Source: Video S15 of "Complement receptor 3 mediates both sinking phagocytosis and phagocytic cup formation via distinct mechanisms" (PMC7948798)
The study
The authors isolate resident peritoneal macrophages from wild-type and knockout mice, present them with human red blood cells coated with antibody and/or complement, and use live 3D spinning disk confocal imaging to test how Fcγ receptors and complement receptors act in phagocytosis.

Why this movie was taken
It tests whether complement receptor 3 (CR3, a β2 integrin) matters when the target carries only IgG, which Fcγ receptors recognise. The macrophages are Itgb2−/−, so they lack the β2 chain and surface CR3. They are labelled green on the surface with Alexa Fluor 488 anti-F4/80 antibody. The IgG-coated human red blood cells are red; the matching figure says their cytosol is loaded with pHrodo Red, a dye that brightens as pH falls. Single-panel 3D reconstruction viewed obliquely; one grid unit is 7.63 µm. Z-stacks were typically taken every 15 s at 37 °C; no clock is printed, and the total duration is not known for certain.

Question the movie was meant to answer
How do macrophages without CR3 respond to IgG-coated red blood cells, and what shape and position does the macrophage membrane take over time?

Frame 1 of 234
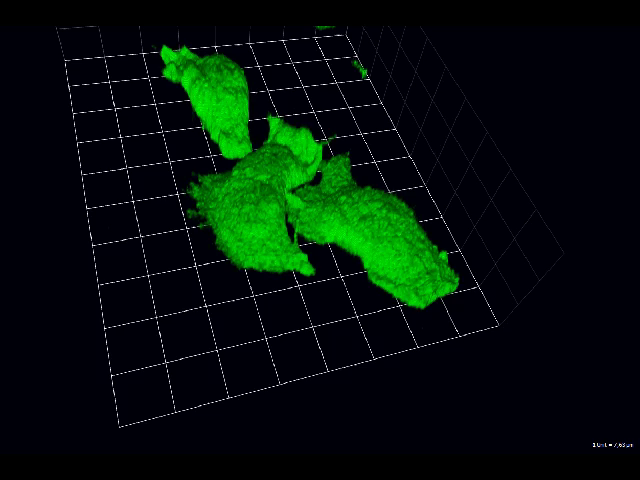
Resident peritoneal macrophages clear IgG-coated particles through Fcγ receptors: clustering on IgG triggers Src-family and Syk kinase signalling, and actin then drives the membrane around the target until it seals into a phagosome, which acidifies. CR3, the αMβ2 integrin, binds the complement fragment iC3b, but β2 integrins have also been proposed to help Fcγ receptors by anchoring the membrane to the target and to actin. These Itgb2−/− cells lack that partner, so the experiment asks whether Fcγ receptors alone can capture and engulf a red cell, and whether the membrane rises as a cup or the target sinks in. F4/80 marks the macrophage surface and pHrodo the red-cell cytosol.

No red cell is visible yet. In other movies of this study, cytosol-loaded red cells shine clearly while still outside a macrophage and vanish from the rendering once F4/80 membrane covers them; so uncovered prey should show here, if its channel is displayed, whereas prey already swallowed would not. Several macrophages lie attached and elongated or spread, the longest spanning roughly 30 µm, so losing β2 integrins has not prevented adhesion, which other integrins probably support. Their surfaces are already active: the central group carries a curved, sheet-like fold resembling a ruffle, and a fringe of fine protrusions at one margin. With no target in sight, these cannot be read as phagocytic cups.

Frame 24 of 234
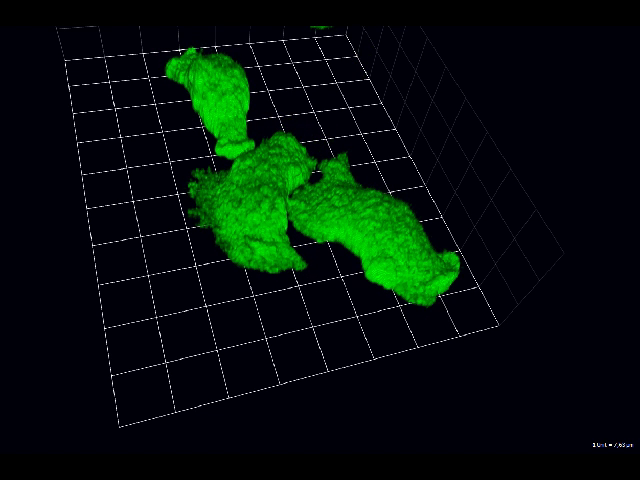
The macrophages are remodelling their cortex with no prey present, folding membrane out and taking it back while the cell bodies stay anchored. The central group's tall curved sheet narrows to a lobe and then merges with the body, and the thin process beside it disappears, behaviour that fits the earlier reading of a ruffle. Meanwhile the neighbour behind pushes out a flared lip at the end facing the central group, and the elongated cell raises a fold at its far tip. Ruffles like these are typically built by Rac- and Arp2/3-driven branched actin, and collapse as that actin disassembles; actin itself is not labelled here.

Making and withdrawing such sheets therefore does not require β2 integrins. Resident macrophages are known to ruffle constitutively, probably sampling their surroundings. The fringe of fine protrusions persists, perhaps held by substrate contacts. Still no pHrodo signal appears, so this is the baseline against which any target-directed cup must be judged.

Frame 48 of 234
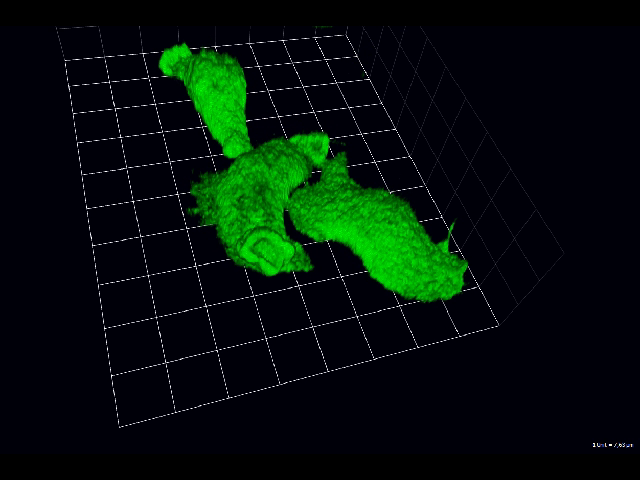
The central macrophage has curled its surface membrane into a cup without any detectable prey. At its near end a shallow crease deepens into a fold, which then rounds up into a raised rim, roughly 6–8 µm across its outer edge, encircling a hollow of about 4–5 µm. A second sheet grows from its opposite end, first as a small peak and then as a broad, curved flap.

These are probably circular ruffles of the kind that can close into macropinosomes, built by branched actin pushing outward around a patch of PIP3-rich membrane; neither actin nor PIP3 is labelled here. Modelling shows that protrusion confined to the edge of such a signalling patch can raise a cup with no solid support inside (PMC8560551). The hollow opens toward the viewer and shows only F4/80-lined membrane, where a red cell should be plain if its channel is displayed; it is also narrower than an undeformed human red cell (7–8 µm). Closure is not visible either.

Cup-shaped membrane therefore forms without β2 integrins, and shape alone will not identify a phagocytic cup. Meanwhile the neighbour behind withdraws its flared lip, and the elongated cell's tip fold gives way to a thin spike.

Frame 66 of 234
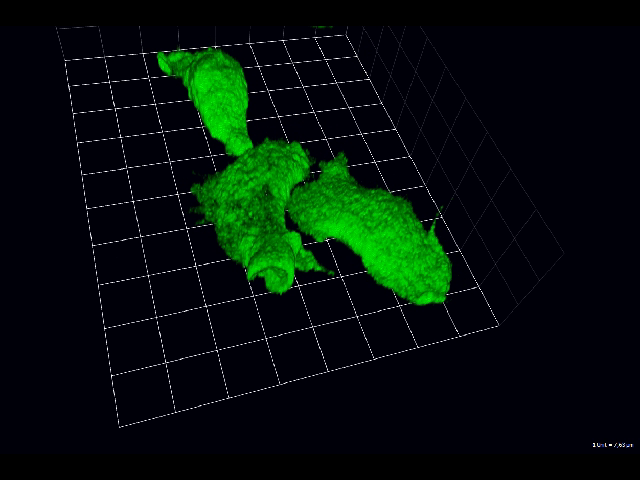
The central macrophage keeps its empty cup but has not sealed it. The rim first stays rounded around the hollow, then the cup deepens and pushes outward from the cell body as a short, curled tube, and its outer edge is now notched and open. Growth of a circular ruffle depends on actin polymerising around the rim, whereas closure needs that ring to converge and the membrane to fuse; here extension is evident and closure is not. With still no pHrodo signal, an abortive or unfinished macropinocytic cup remains the likeliest reading.

The cell's opposite flap shrinks back into the body over the same interval, so this cup outlasts it, while a small process beside the cup draws out a pointed tip. The elongated macrophage raises a new fold at its far end and reabsorbs it, leaving a thin spike, perhaps a filopodium or retraction fibre. Without β2 integrins, these cells can thus sustain a deep membrane cup as well as brief ruffles.

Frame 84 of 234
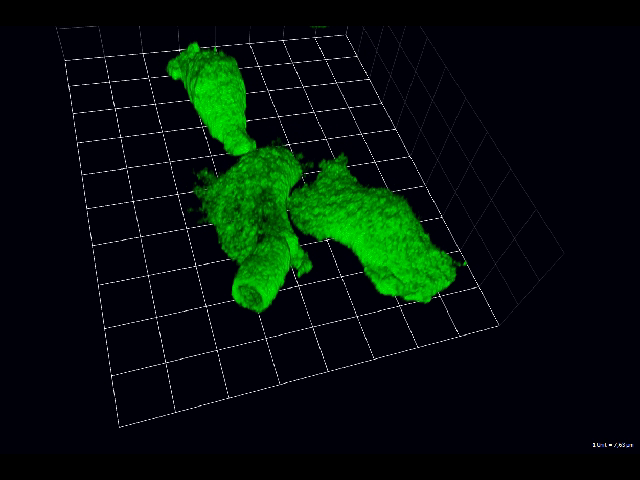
The central macrophage is turning its cup into an open tube, so the rim is still being extended and the earlier "abortive" reading now looks unlikely. The notch first fills in to make a continuous ring. The wall behind it then lengthens steadily to roughly 10–12 µm, while the mouth holds at about 4–4.5 µm inside a tube 6–7 µm wide and does not pinch shut.

Actin polymerising all around the rim would explain even elongation without convergence, with membrane probably drawn from surface folds or internal vesicles. F4/80 lines the inside of the mouth, no pHrodo signal is visible there, and the mouth is narrower than an undeformed red cell, so nothing shows that a target is guiding the wall. β2 integrins are thus not needed to build a long tubular cup.

Nearby, the small process withdraws its pointed tip. The elongated macrophage loses its spike and spreads a broad ruffle at its far end, while the rear cell refolds its outer margin into short lobes.

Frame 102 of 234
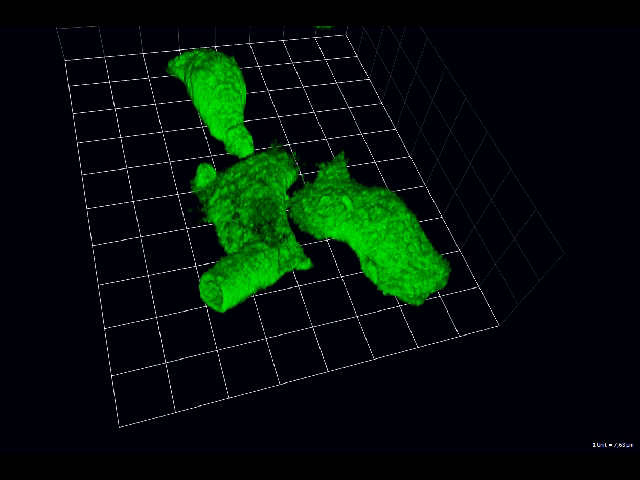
The central macrophage swings its tube as a single unit, away from the elongated neighbour by roughly 40°, so an actin-built wall is being repositioned as well as extended. The tube keeps its width of about 6–7 µm and now spans about 13–15 µm, though part of that gain may be the changed viewing angle. Its base broadens into the small side process, which probably shifts the anchorage. Uneven actin assembly or myosin pulling at the base could turn it; neither is labelled.

The hollow looks shallower, with F4/80 across much of the mouth, so the floor may be rising or the line of sight changing; closure is not shown. The mouth is a real end rather than a slice through the top of the imaged volume, because its face is narrow along the tube, whereas a level slice through a leaning tube would be drawn out along it.

At its fringed margin the same cell raises a small ring that grows into a rounded knob, while the elongated cell sprouts two short dorsal pegs. With no pHrodo signal, this remains probable surveying without β2 integrins, not demonstrated capture.

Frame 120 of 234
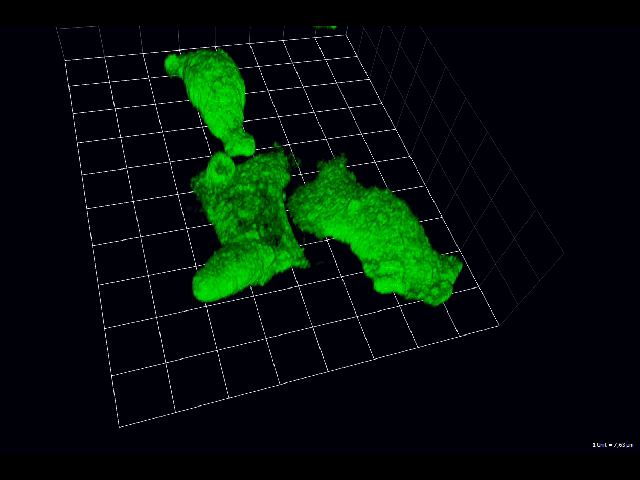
The central macrophage has closed over the opening at the end of its tube: the mouth narrows to a small pit within about a minute (four 15 s stacks), then disappears beneath a smooth, rounded tip. The tube itself is not being pulled in yet; it reaches about 14–15 µm and holds that length and its 6–7 µm width. Contractile closure is the likeliest explanation, with the actin ring converging, perhaps helped by myosin, before the membrane fuses. Fusion is not shown, however, and the pit could instead have flattened as its floor rose. No pHrodo signal was visible in the mouth while it was open; anything now enclosed would be hidden by the F4/80 surface, however bright.

Meanwhile the knob at the fringed margin widens into a ring around a hollow, probably a new cup. The elongated cell reduces its two dorsal pegs to one low bump and refolds its far end into lobes, and the rear cell draws its outer margin into a rounded knob. Membrane remodelling thus remains vigorous without β2 integrins, but target capture is still unproven.

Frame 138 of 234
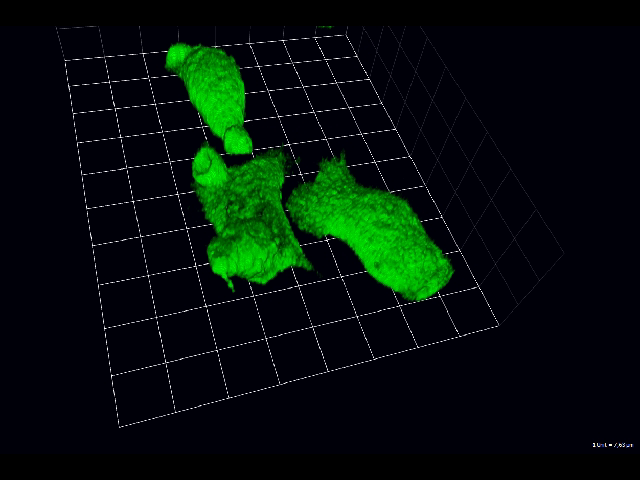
The central macrophage is dismantling its long protrusion and pulling it back into the body. Creases appear first near the base while the tip is still smooth, then spread as the protrusion shortens into a low, wrinkled mound. Actin disassembly, perhaps aided by myosin, would shorten the core faster than the membrane can be taken up, so the surface buckles. A thin thread emerges late from the mound's outer edge, possibly a retraction fibre or filopodium. An IgG-coated red cell swallowed by a wild-type macrophage in another movie of this study leaves a rounded bulge; here the mound is broad and creased, weakening the idea of a hidden target. Fluid uptake cannot be judged.

At its fringed margin, the same cell extends the new cup into a short, outward-leaning column whose hollow narrows to a curved crease, probably through infolding. The elongated macrophage absorbs its dorsal bump and merges its far-end lobes into a smooth, blunt end, while the rear cell's outer knob enlarges. Without β2 integrins, protrusions are thus retracted as readily as built, and capture remains unshown.

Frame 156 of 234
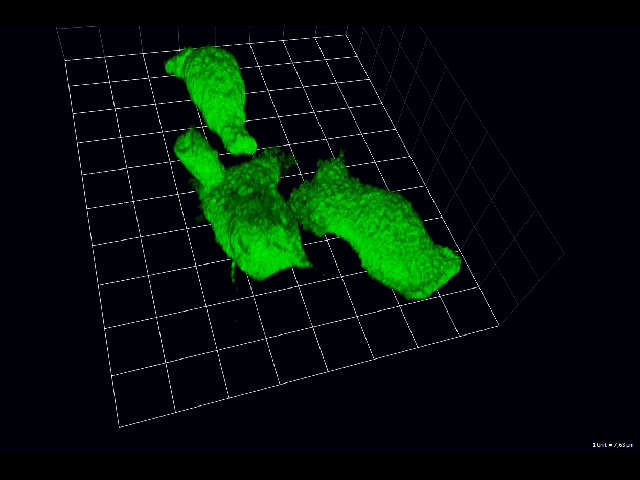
The central macrophage has shifted its protrusive activity from one end to the other. It finishes absorbing the collapsed protrusion early: the wrinkled mound flattens into the body, and its creases then largely smooth out, as expected if slack membrane is taken up or spread over the cell. Meanwhile the column at the fringed margin leans outward and lengthens steadily, from roughly 7 to 11 µm in this oblique view over about 45 s, while staying about 5–6 µm wide, slimmer than an undeformed red cell. Both structures may draw on a shared supply of actin and membrane, though that is a guess. A curved crease persists at the column's tip, so it may be a narrowed cup, but sealing is not shown.

Thin threads come and go where the mound retracted, which suits retraction fibres or filopodia. The elongated macrophage raises a pointed flap at its blunt end and then broadens it, while the rear cell shrinks its outer knob and reshapes the lobe facing the column. With still no pHrodo signal, the new column again looks like searching or fluid sampling without β2 integrins, not a response to IgG.

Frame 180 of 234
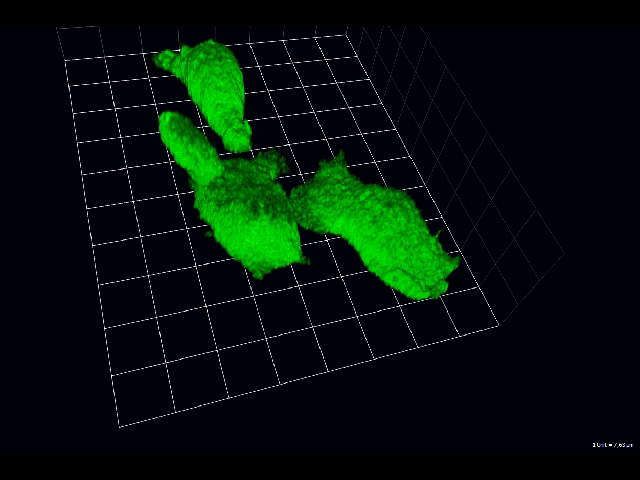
The central macrophage keeps driving its column outward, turning the creased tip into a smooth, rounded end, so it now resembles a finger-like pseudopod more than a cup. It grows from about 11 to 16 µm in this oblique view, mostly in one early burst of about 4–5 µm in 30 s that coincides with loss of the crease, then slows and stalls while staying about 5–6 µm wide. Actin polymerisation probably pushes the tip. The cup may have closed, but a column tilting down relative to the viewer would also look longer and turn its tip out of sight, so sealing remains unshown.

The same cell's opposite end smooths into a dome and loses its thread after a brief side spike, completing recovery from the collapsed protrusion. The rear cell draws its outer knob into a thin, ruffled process, and the elongated cell folds its far flap into a rolled lip. With no pHrodo signal, this long reach without β2 integrins still lacks a visible target.

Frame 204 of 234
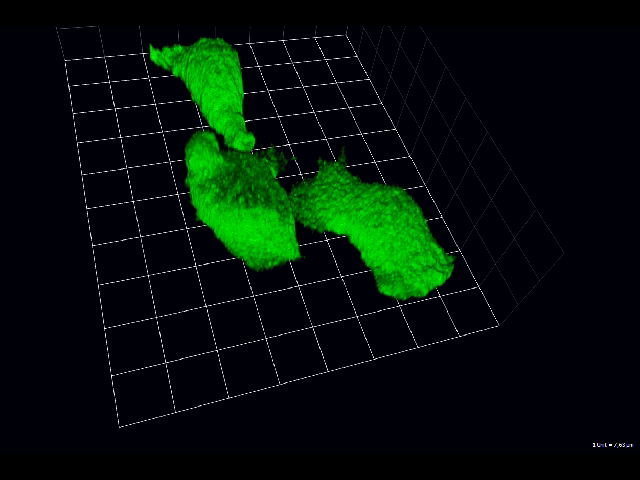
The central macrophage is reclaiming its second long protrusion, so the outward reach has reversed without a visible target. The column shortens steadily from about 15 to 8–9 µm, thickens at its base, and swings toward the rear cell until it is a stubby lobe continuous with the body. Actin disassembly and rearward flow, perhaps with myosin contraction, could pull it in. Tilting toward the viewer would exaggerate the shortening, but the broadening base favours real retraction. Unlike the first protrusion, it does not buckle into creases, so membrane is probably being taken up or spread over the body as fast as the core shortens.

The rear cell rounds its facing lobe into a small knob close to the central cell, while its outer process sharpens to a ragged point. The elongated cell unrolls its far lip into a broad, blunt end with a small fold. Without β2 integrins, extension and withdrawal thus repeat, and with still no pHrodo signal, the response to IgG remains untested.

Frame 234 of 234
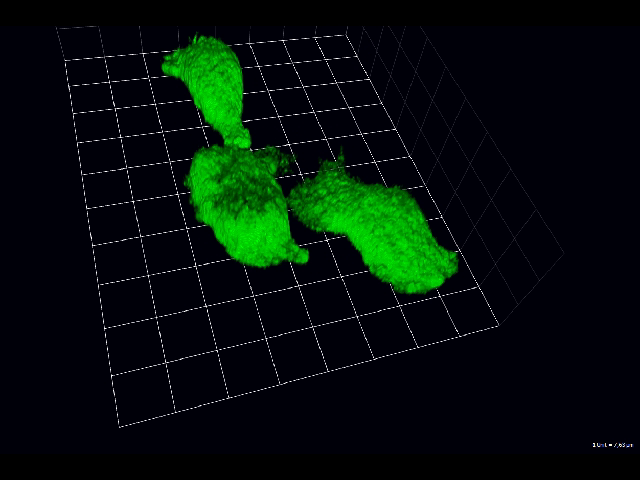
The central macrophage finishes absorbing its second long protrusion and then starts a much smaller one at its opposite end. The remaining lobe flattens into a rounded shoulder first. A pointed corner at the other end then extends quickly into a blunt process about 3 µm long, which persists. This repeats the earlier switch between ends, fitting, but not proving, a shared supply of actin and membrane.

The rear cell shortens its ragged outer process into a knob and later raises fine spikes, probably filopodia. Its facing knob lies against the central cell in this view, though contact in depth is unproven. The elongated cell smooths its far lip, then forms a small side lobe.

No pHrodo signal has appeared at any point, so these frames show vigorous remodelling without β2 integrins but cannot show whether IgG-coated cells are captured or engulfed normally. Either no uncovered red cell entered the imaged volume or its channel is not displayed; dim pHrodo at neutral pH is a poor explanation, because loaded red cells outside macrophages are bright in other movies of this study.

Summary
Itgb2−/− macrophages stay attached without β2 integrins while their surfaces, marked by F4/80, ruffle continuously. The 234 frames hold 40 successive stacks, each repeated about six times, so at the typical 15 s per stack the movie lasts about 9.75 min. Early on, the central cell makes and reabsorbs sheets. By frame 48 (~2 min) it forms a cup 6–8 µm across its rim that extends into an open tube by frames 66–102 (~2.75–4.25 min). The mouth is lost by frame 120 (~5 min), when the tube is about 15 µm long, and by frame 138 (~5.75 min) the protrusion has shortened into a wrinkled mound. A second cup, at the opposite end, becomes a column by frame 156 (~6.5 min), reaches about 16 µm by frame 180 (~7.5 min), shortens by frame 204 (~8.5 min) and is absorbed by frame 234. Branched actin probably drives extension, and disassembly or contraction withdrawal, but neither was labelled. Neighbouring cells make shorter folds and knobs. No pHrodo signal appears.

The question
The movie answers only in part. It shows the membrane's shape and position: without CR3, it rises outward as cups that lengthen into tubes or columns 5–7 µm wide (frames 48–120 and 120–180), then returns to the body. It does not show the target. Dim pHrodo is unlikely to be the reason, because loaded red cells outside macrophages are bright in other movies of this study; either no uncovered red cell entered the volume or its channel is not displayed. If displayed, the open mouths were empty, as suits spontaneous, macropinocytic-type ruffling. The first tube's mouth, about 4–4.5 µm, would fit only a deformed red cell. Red cells swallowed earlier would be hidden beneath the F4/80 surface, so capture, sealing and acidification cannot be judged. In the wild-type IgG movie, membrane covers a red cell in about 45 s from the first rim; the first tube here stays open for nearly 3 min, but without a target that is not evidence of a delay caused by losing CR3.

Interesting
1. The central cell grows its second column as the first protrusion collapses (frames 120–156, ~1.5 min). The two sites may compete for actin, Rac activity or membrane. Confidence is low, from one cell. Imaging LifeAct and membrane tension in many cells, or triggering one site with optogenetic Rac, would test it.

2. Both protrusions keep a nearly constant width while lengthening, 6–7 µm for the first and 5–6 µm for the second, with no target visible in the first tube's open mouth. The actin rim could set its own calibre; modelled cups self-organise without a solid support (PMC8560551). The constancy is fairly clear, the cause unknown. A target channel confirmed to be displayed, IgG beads of different diameters and uncoated targets would separate self-set from target-set calibre.

3. The first protrusion wrinkles as it shortens, whereas the second withdraws smoothly (frames 138 and 204). Membrane uptake may lag core shortening in the first, or only the first may have sealed and lost its contents' support. The difference is moderately certain, the mechanism speculative. Membrane dye, fluid-phase dextran and myosin or dynamin inhibition would help.

